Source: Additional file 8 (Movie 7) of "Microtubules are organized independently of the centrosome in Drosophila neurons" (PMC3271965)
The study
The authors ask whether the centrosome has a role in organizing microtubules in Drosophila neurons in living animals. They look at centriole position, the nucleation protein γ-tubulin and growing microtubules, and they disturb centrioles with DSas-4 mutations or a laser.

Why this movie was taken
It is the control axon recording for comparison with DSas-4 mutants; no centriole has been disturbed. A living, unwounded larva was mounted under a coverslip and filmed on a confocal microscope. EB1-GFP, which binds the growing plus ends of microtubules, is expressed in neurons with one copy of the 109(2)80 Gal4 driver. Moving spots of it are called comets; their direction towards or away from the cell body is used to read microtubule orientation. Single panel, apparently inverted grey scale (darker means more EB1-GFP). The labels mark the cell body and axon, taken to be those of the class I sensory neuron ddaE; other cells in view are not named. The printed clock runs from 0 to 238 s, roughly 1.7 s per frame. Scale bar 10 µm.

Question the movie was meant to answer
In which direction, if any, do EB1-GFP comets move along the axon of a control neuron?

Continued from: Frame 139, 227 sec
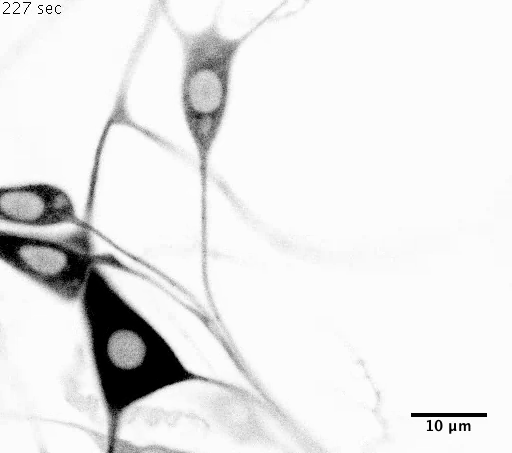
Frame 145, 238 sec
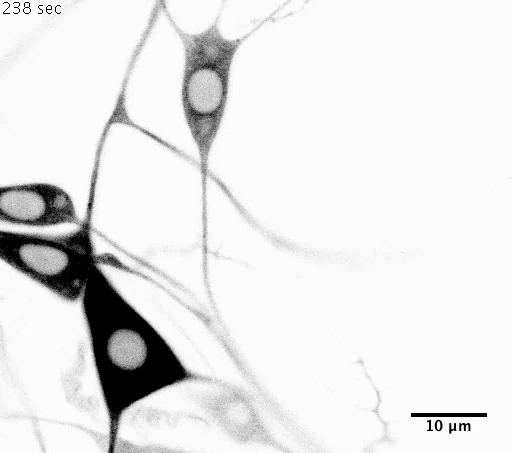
DdaE's axon still carries outward-growing plus ends at the close. One comet moves from about 10 µm at 227 s to 11.5 µm at 238 s, roughly 0.12 µm/s. A fainter one runs from about 2.4 to 4.3 µm by 236 s, past the crossing process, near 0.2 µm/s. Across the recording, at least ten axonal comets move away from the cell body, and I can follow none moving toward it.

A small, smooth depth shift of the larval body wall, with almost no sideways movement of the cell bodies, brings the dendrite level back into focus from about 233 s. The long branched process sharpens along both arms and now runs without a break into the upper corner of the lower clustered neuron, just above the strongly labelled neuron's tip. This is the strongest evidence yet that it is that neuron's dendrite. The bundle and upper clustered axon fade as the distant branches and a weakly labelled cell's nucleus sharpen, so the axons have not lost EB1-GFP.

At 238 s a compact EB1-GFP spot stands out in this probable dendrite near its cell body, perhaps a growing plus end, but too few frames show it to give a direction.

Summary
Sensory neurons keep microtubules growing in their axons and dendrites, and the orientation of these tracks helps direct motor-driven cargo. EB1-GFP marks growing plus ends as comets. They are faint against the soluble pool in ddaE's thin axon, but following each one along the axon shows steady growth away from the cell body from the first seconds to the last. In two of ddaE's dendrites, the clearest comets move toward the cell body. From 90 s the body wall moves repeatedly, probably by muscle contraction, with the clearest sideways shifts at 90 to 97, 125 to 139 and 170 to 189 s. The neurons ride passively: ddaE's proximal axon bows by up to about 2.7 µm, then straightens, while the crossing dendrite's branch point stays put and comets continue outward. From 189 to 238 s the tissue settles and ddaE nearly regains its starting shape. Its axon never breaks or beads. Larger apparent EB1-GFP gains and losses mostly follow depth or tilt.

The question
The movie answers it: comets in this control axon move away from the cell body. At least ten can be followed over about 1 to 5 µm each, at roughly 0.1 to 0.2 µm/s, and they are seen both when the tissue is still (3 to 56 s, 142 to 170 s, 195 to 238 s) and while the axon bends. I found no sustained comet toward the cell body; a few faint or short ones could be missed, above all at process crossings. The axon's growing microtubules are therefore plus-end-out, as reported for other Drosophila axons (PMC7394546). The matched DSas-4 axon recording also shows outward comets. One cell cannot give a frequency or a spread of speeds; kymographs from several larvae would.

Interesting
1. Axon and dendrites of the same cell grow microtubules in opposite directions. In ddaE's dendrites the clearest comets move inward at about 0.08 to 0.15 µm/s (36 to 61, 80 to 108, 122 to 146, 160 to 200 s), though a faint one seems to go outward (141 to 167 s). From 92 to 99 s a streak crosses the nucleus about 1.2 µm toward the axon side. In other work on these neurons, plus ends in the cell body are guided toward the axon (PMC7394546). I am confident of the two directions, less so of the outward exception and of the streak being a plus end. Three-dimensional imaging of the cell body would test it.

2. ddaE's axon slides past the crossing dendrite, while neighbouring cell bodies slip relative to each other (90 to 97, 125 to 139, 170 to 189 s). Axons may carry slack and be held by different tissue from dendrites. I am confident of the sliding, less so of its cause. Labelling glia, muscle and epidermis during imposed stretch would test it.

3. The lower clustered neuron's axon has a thickened, kinked start that keeps its place whenever in focus. It could be a bend, a swelling or a specialised initial segment. I am fairly sure it is stable, but unsure what it is. Membrane and cytoskeletal markers in z-stacks would tell.

4. Pale bodies persist beside the nuclei of ddaE, on its axon side, and the upper clustered neuron. Probably they are organelles excluding EB1-GFP, which could shape where microtubules run in the cell body. Confidence is moderate; Golgi, lysosome and ER markers would identify them, and centriole and γ-tubulin labels would show whether microtubules are nucleated nearby.

